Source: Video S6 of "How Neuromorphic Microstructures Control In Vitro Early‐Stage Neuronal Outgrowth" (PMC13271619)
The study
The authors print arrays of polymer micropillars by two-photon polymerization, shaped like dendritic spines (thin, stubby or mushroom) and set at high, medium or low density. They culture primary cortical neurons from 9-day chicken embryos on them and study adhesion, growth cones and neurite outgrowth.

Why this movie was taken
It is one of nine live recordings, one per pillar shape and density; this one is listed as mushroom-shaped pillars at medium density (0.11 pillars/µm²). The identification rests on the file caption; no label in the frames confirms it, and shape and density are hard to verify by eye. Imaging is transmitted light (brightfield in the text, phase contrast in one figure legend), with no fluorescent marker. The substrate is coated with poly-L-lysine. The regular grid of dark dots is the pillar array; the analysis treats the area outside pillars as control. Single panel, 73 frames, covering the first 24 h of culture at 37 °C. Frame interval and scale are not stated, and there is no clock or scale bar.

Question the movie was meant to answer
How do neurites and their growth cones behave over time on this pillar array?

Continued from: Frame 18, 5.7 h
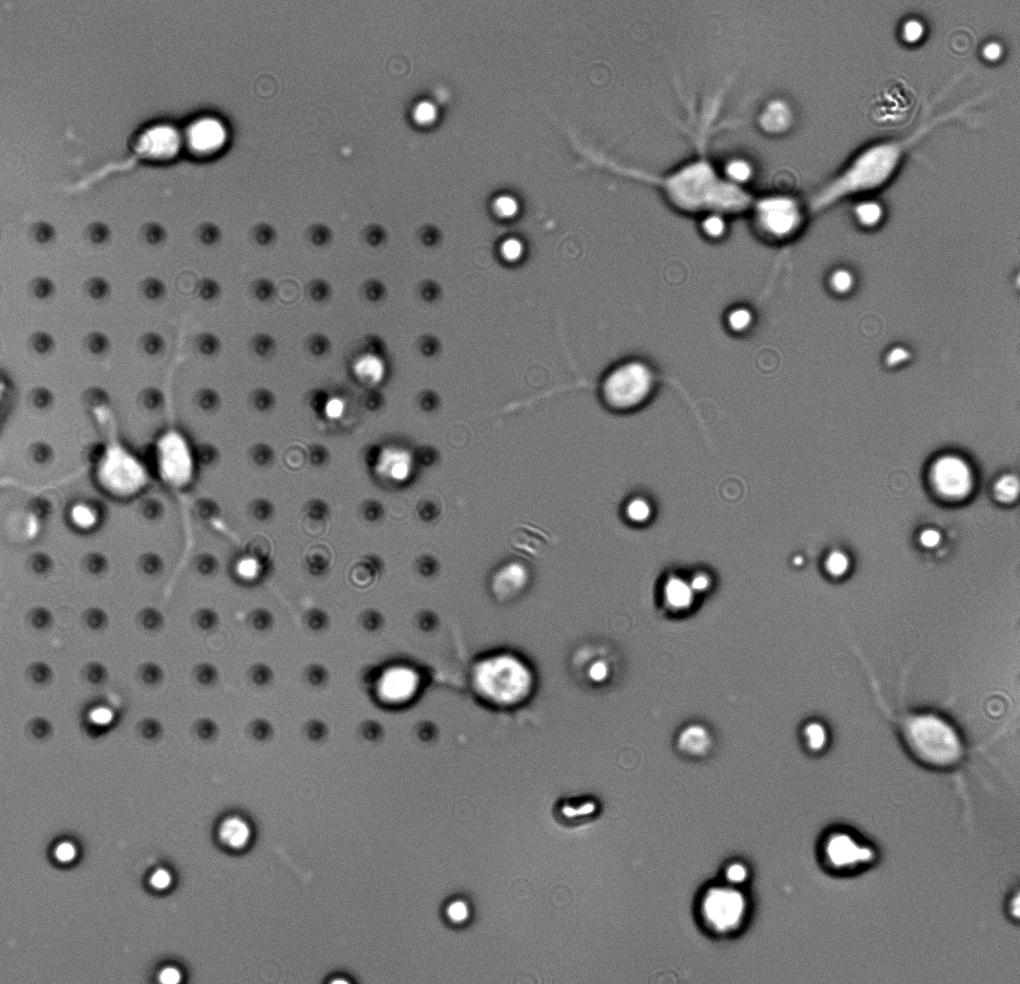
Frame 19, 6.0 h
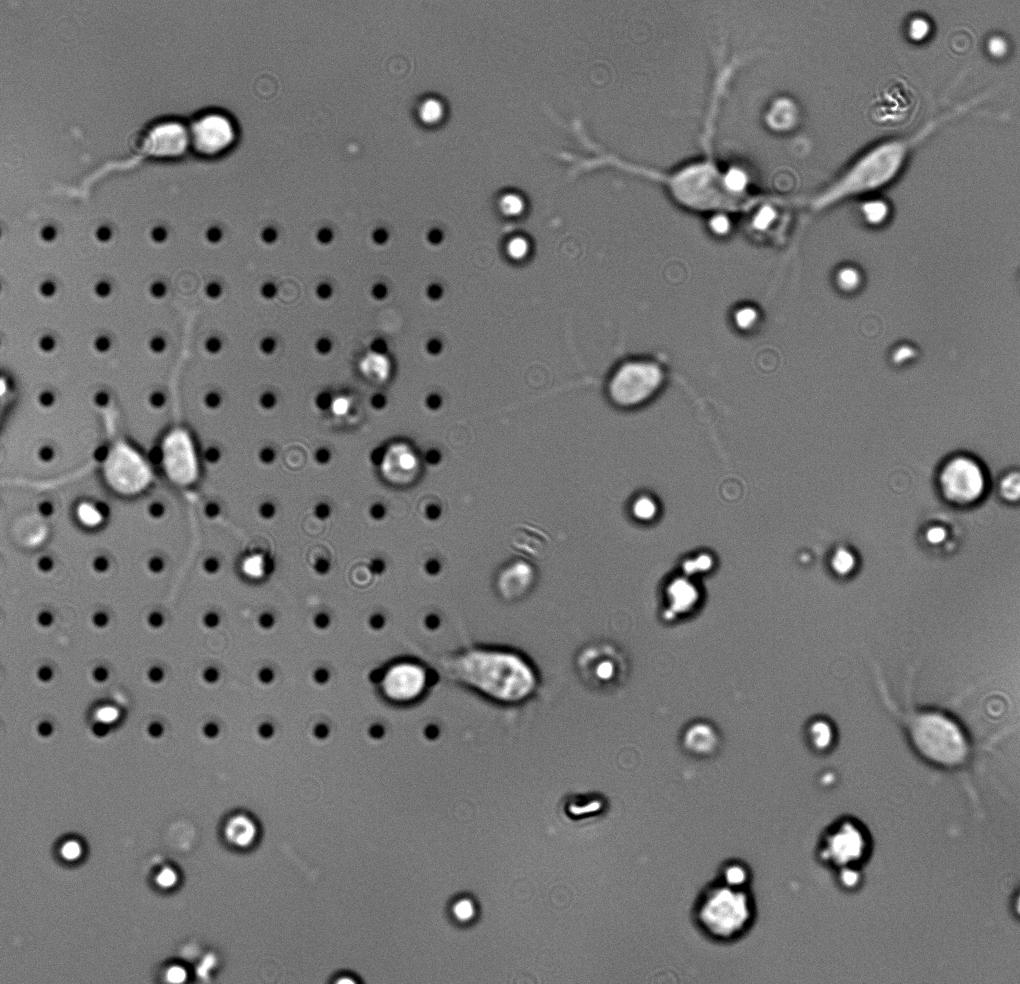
The central rounded cell of the flat-substrate cluster has probably died: within one interval its smooth body collapsed to a compact bright core in a ragged, pale envelope, consistent with membrane failure or late apoptosis. Its neighbours did not recoil, and a thin strand now visibly joins them past the remnant. The forked process that lay beneath this cell persists and appears to arise from the tip of the right neuron's trailing process, so it probably belongs to that neuron.

The left neuron has consolidated its short shaft into a longer neurite with a branching growth cone, while its main neurite's tip has forked. Microtubule entry behind actin-rich tips would explain both.

Beside the array, the large soma has changed from round to teardrop-shaped, with a broad process tapering toward the edge pillar and its attached cell, which stays displaced toward the soma. This fits renewed traction on the cell, without excluding the pillar as a second anchor. The hooked process stays at its pillar without clear advance; a focus shift limits comparison of its thickness.

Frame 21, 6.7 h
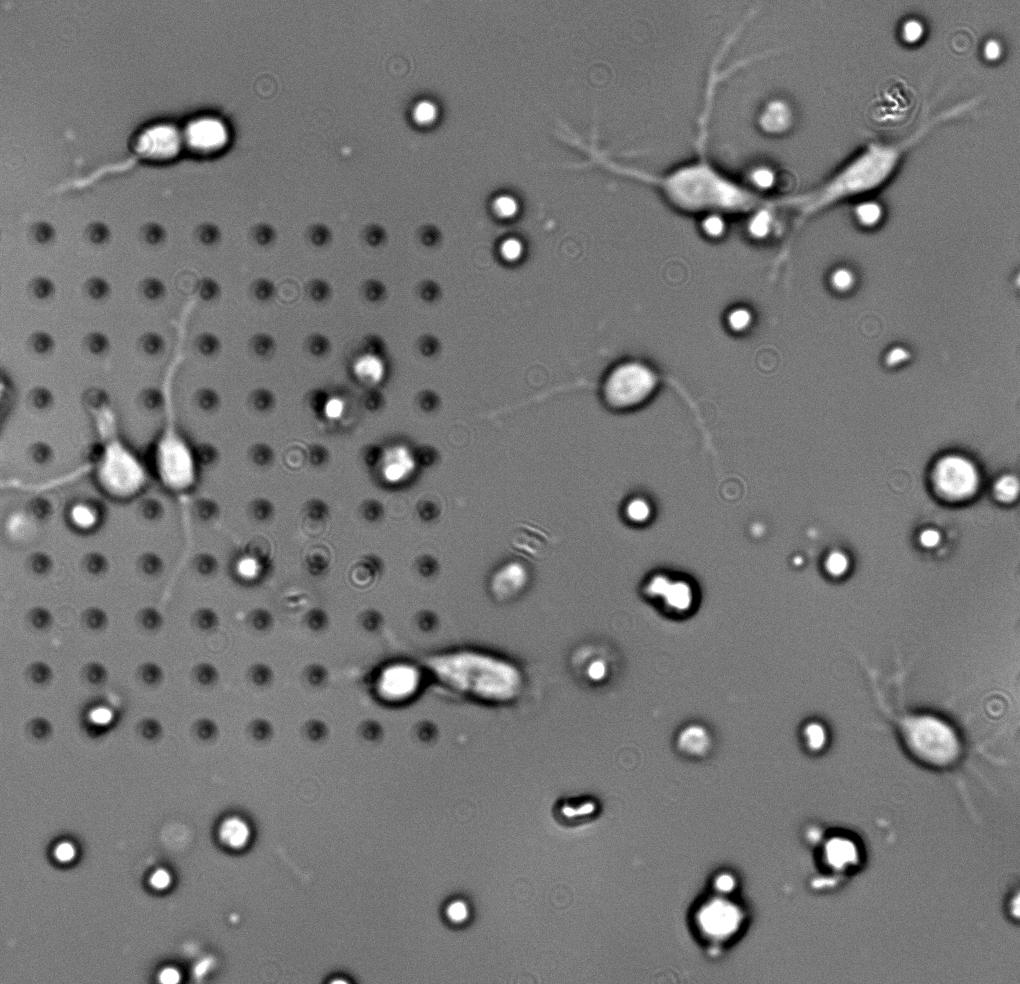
The neurons are pruning side branches while lengthening selected neurites, a step toward simpler polarity. On flat substrate, the oval neuron shows this best: its left process shortened into a splayed base by 6.3 h, then regrew as one shaft by 6.7 h, while the opposite process lost its visible fork. Growth-cone branches probably compete for adhesion and microtubules. The clustered left neuron lengthened and branched its upper neurite, and its soma now tapers toward the right neuron. That fits tension across their link, which outlasted the dead cell's ragged envelope.

Beside the array, the large soma has elongated and edged toward the bright pillar-edge cell, losing fine rear processes seen at 6.3 h. This strengthens the traction reading, with the anchor unresolved. Thin processes now extend beyond the contact, their origin unclear.

On the array, the hooked process stays at its pillar, while the neighbour's upper neurite advanced slightly, its tip bending toward another pillar; changed focus limits any claim of contact.

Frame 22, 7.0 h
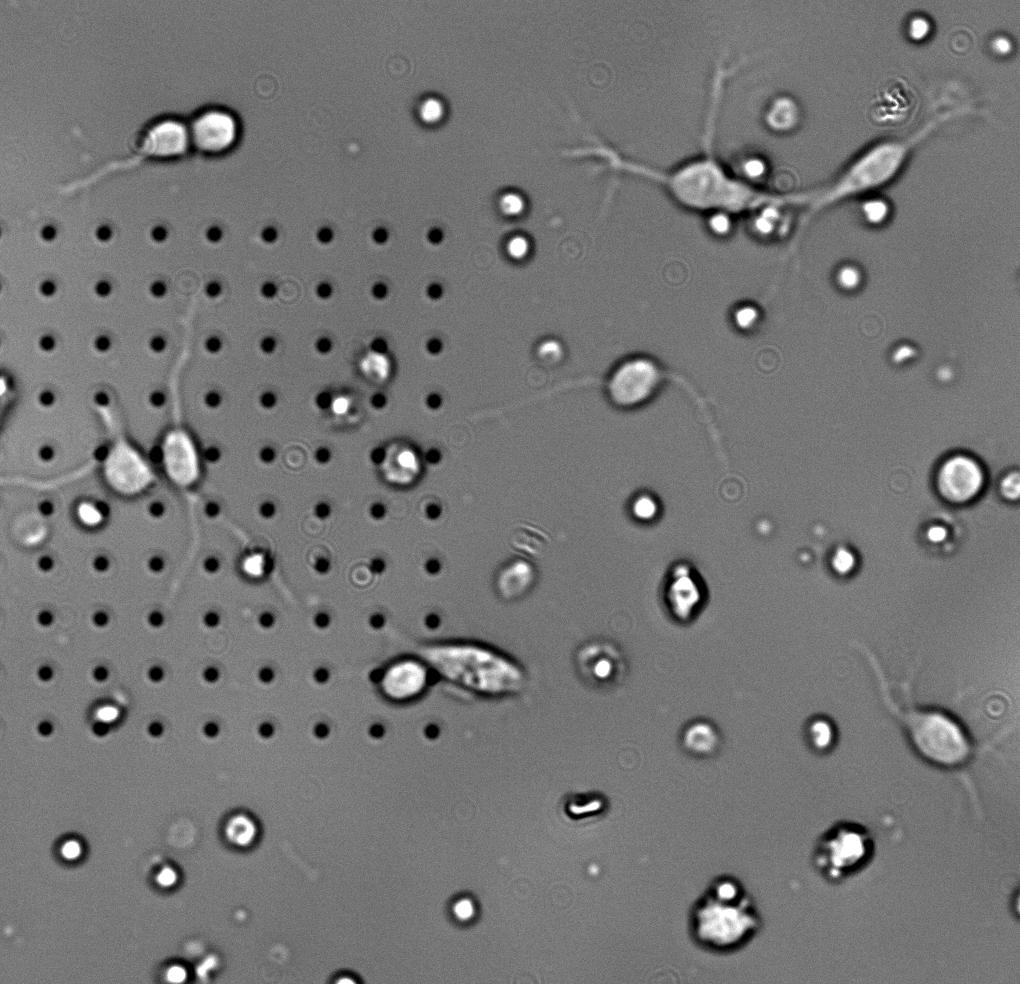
The neurons keep redistributing growth among processes. Beside the array, the large soma has stretched into a spindle whose leading end now runs along and past the bright edge cell and continues as a thin process toward an edge pillar. At least one process of unclear origin at 6.7 h therefore probably belongs to this soma, making that cell less likely to be its only anchor; the pillar or the surface around it could also carry load.

On the array, the hooked process stays at its pillar. The neighbour's side branch can be followed diagonally between pillars and apparently past a bright cell, though sharper focus accounts for much of its new clarity.

On flat substrate, the clustered left neuron's upper neurite lost its long distal tip, while the right neuron's growth cone spread. The lower isolated neuron replaced its fans with fewer, longer processes, consistent with pruning. Several neurite-free cells became ragged or granular, probably from advanced blebbing and death.

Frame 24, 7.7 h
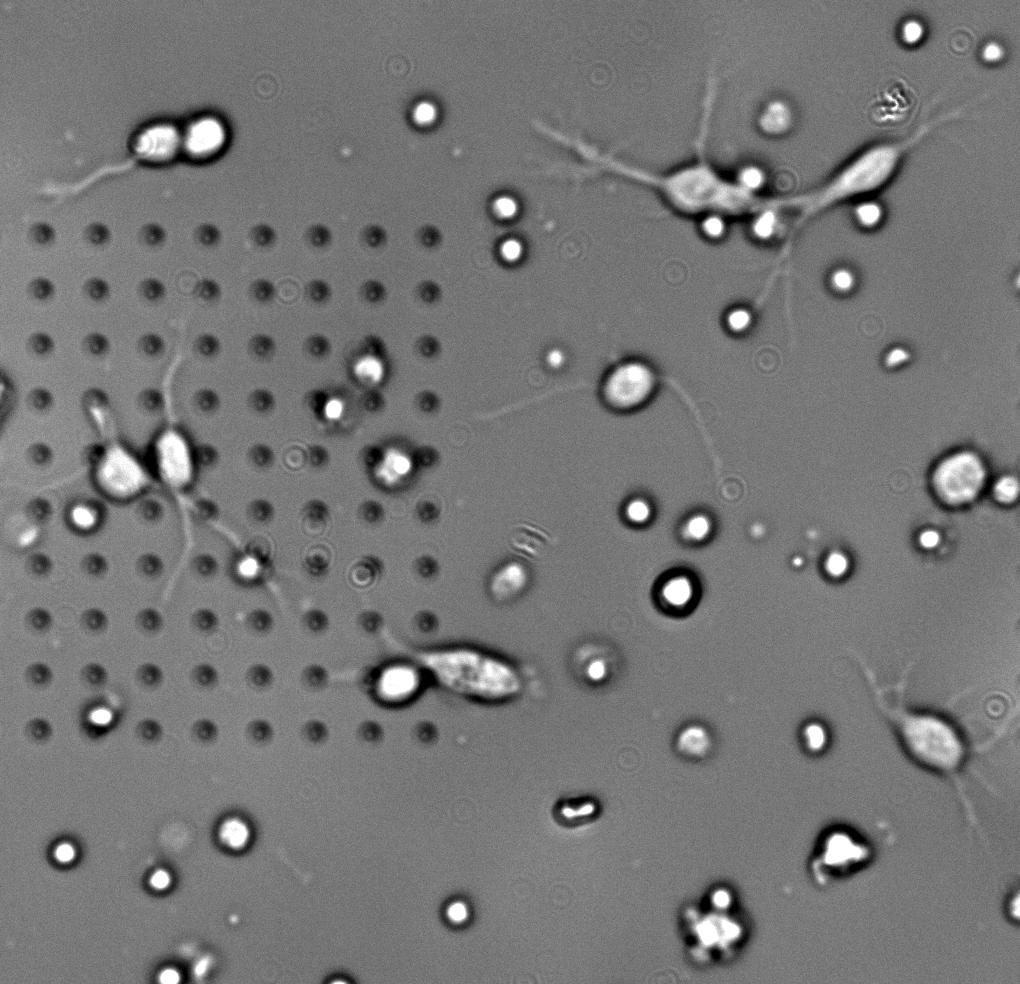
The neurons are mostly branching and reselecting branches, with net outgrowth clearest on flat substrate. The clustered left neuron straightened and lengthened its main neurite, leaving fine side branches behind the tip, while the right neuron's trailing process forked, one branch reaching a small bright cell. The paired cell's neurite splayed, then advanced as a single shaft. Growth cones probably split on actin and advance where microtubules invade. The lower isolated neuron regained side branches, so its pruning was temporary.

Beside the array, the large soma stayed elongated but stopped advancing and lost its underside process. A thin process now extends past the bright edge cell between pillars, its owner uncertain.

On the array, the hooked process remains at its pillar, and the neighbour's upper neurite shows a brief fork without net growth; a focus shift prevents firm claims of thickening or retraction.

One ragged neurite-free cell became smooth and round again, so I called its death too early. Another kept blebbing.

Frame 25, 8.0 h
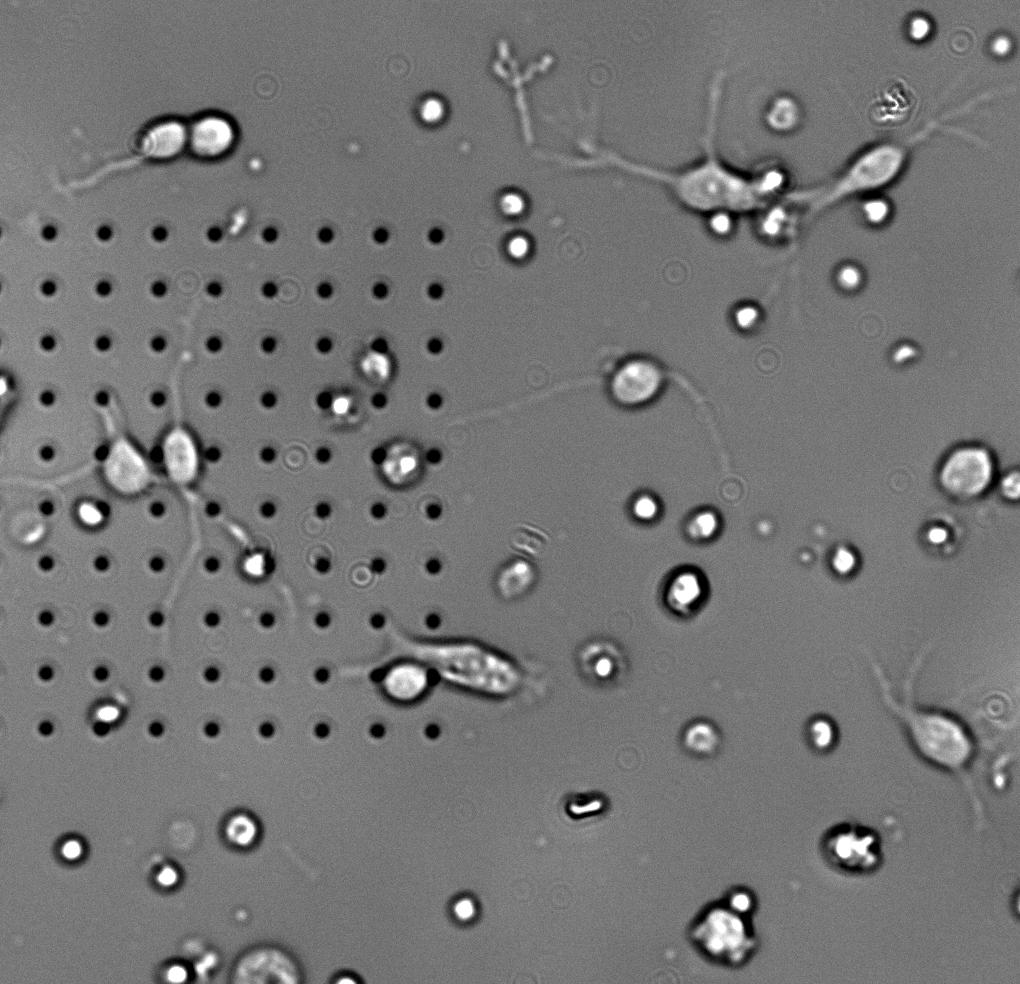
The neurons are again favouring a few neurites and shedding others. On flat substrate, the oval neuron's left process advanced about half a pillar spacing and now nears the array edge while its opposite process held its length, so this neuron may soon test pillar contact. The lower isolated neuron lost its right-hand branches, keeping an upper pair and a lower process. The right clustered neuron's growth cone spread into several branches, probably by actin-driven exploration. The left one's main neurite shifted sideways at its tip, beside a newly appeared, knobbly branched structure. That could be a new growth-cone arbor, but its abrupt arrival and beaded texture also suit settled debris.

Beside the array, the process of uncertain owner now appears to fork from the large soma's leading end, so it is probably that soma's own.

On the array, the hooked process still ends at its pillar, and the neighbour's lower neurite reaches further past a pillar without stopping there, although much sharper focus may exaggerate this gain.

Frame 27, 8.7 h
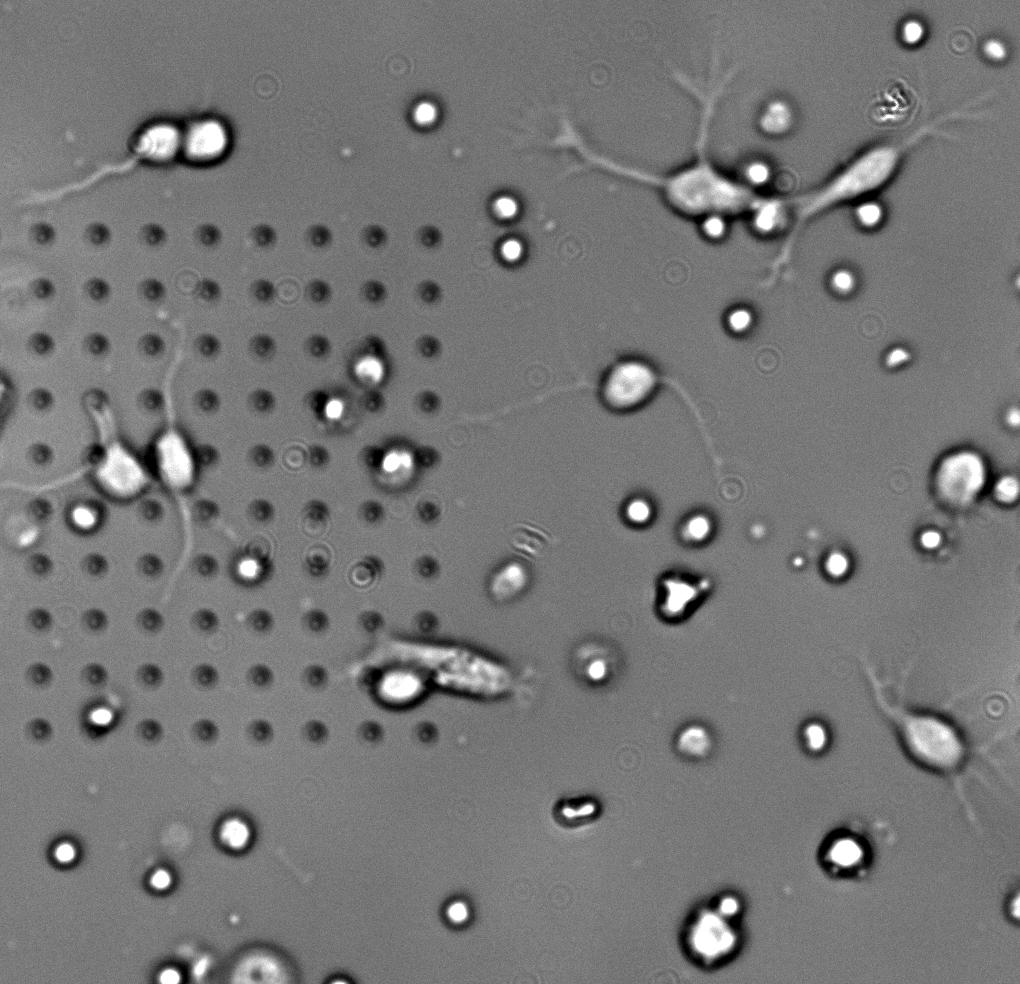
The neurons are moving several growth cones from splitting to advance, with flat substrate still showing the clearest outgrowth. The clustered left neuron's main neurite forked by 8.3 h, then gathered into one triangular, filopodia-rich growth cone, while its upper neurite split into three. Actin-driven splitting followed by selective microtubule entry would explain both. The knobbly structure vanished within one interval while the neurite persisted, so it was probably debris. The right neuron's faint trailing fan became a thicker process, and the lower isolated neuron regrew right-hand branches. The paired cell's neurite advanced about half a pillar spacing outside the array's edge, whereas the oval neuron's process stalled near it.

Beside the array, the large soma replaced its thin leading processes with a broad, blunt front, consistent with spreading or somal advance.

On the array, the hooked process stays at its pillar. The neighbour's side branch thinned by 8.3 h and lost its visible distal part, suggesting retraction. Its lower neurite now looks shorter, but the focus shift at 8.7 h leaves that uncertain.

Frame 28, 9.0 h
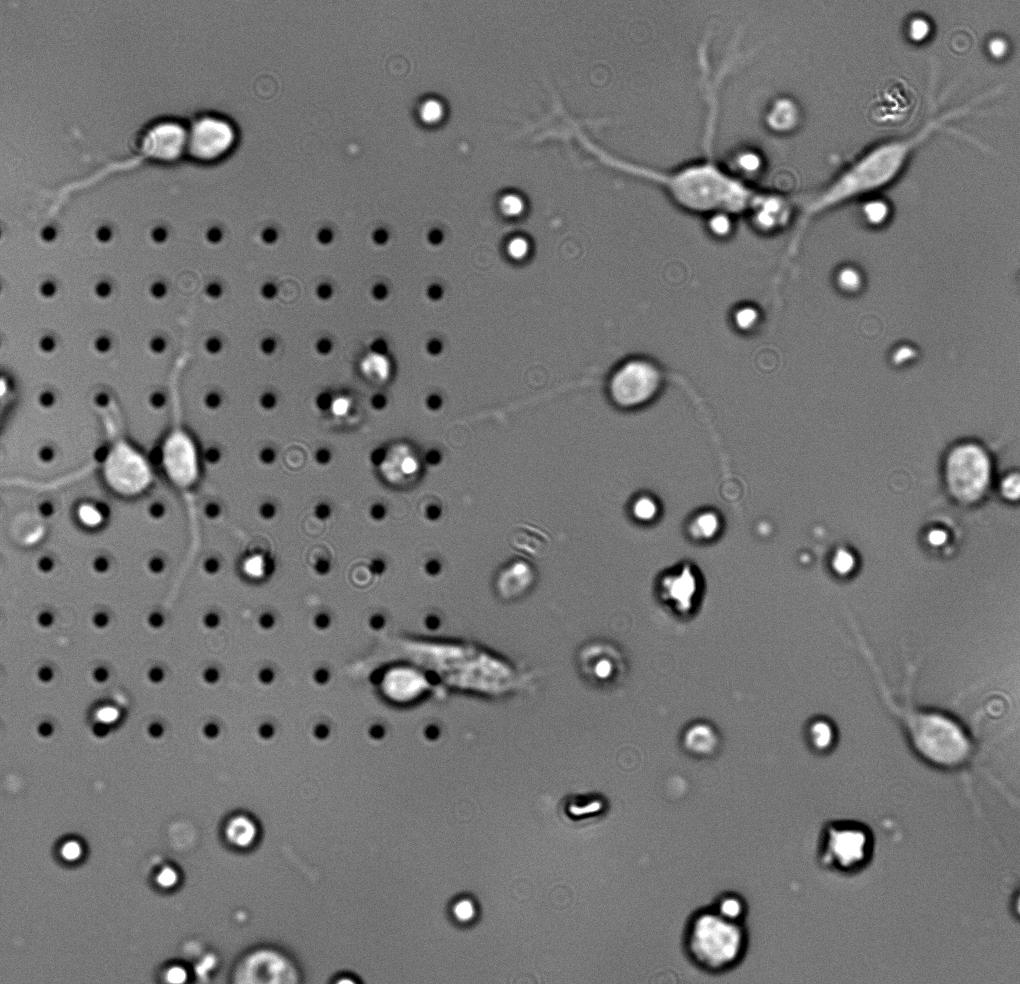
The neurons are again trading consolidated tips for exploratory ones. The left clustered neuron's triangular growth cone has splayed into several branches, so its gathering was temporary. Its upper neurite lengthened on two branches while a third disappeared, and the right neuron's leading tip forked widely. Local actin growth with selective microtubule entry probably explains both. The lower isolated neuron extended one upper process by about a pillar spacing, its strongest candidate so far for a dominant neurite, though not a proven axon.

The paired cell's neurite withdrew its outer reach and now splays beside the array, one prong pointing at a top-row pillar. That could be probing of the array edge, but contact is unproven.

On the array, the hooked process stays at its pillar. The neighbour's lower neurite ends close to a pillar even in sharper focus, making some shortening since 8.0 h more likely. One neurite-free cell there now shows a pale body and compact core, possibly dying, although refocusing contributes.

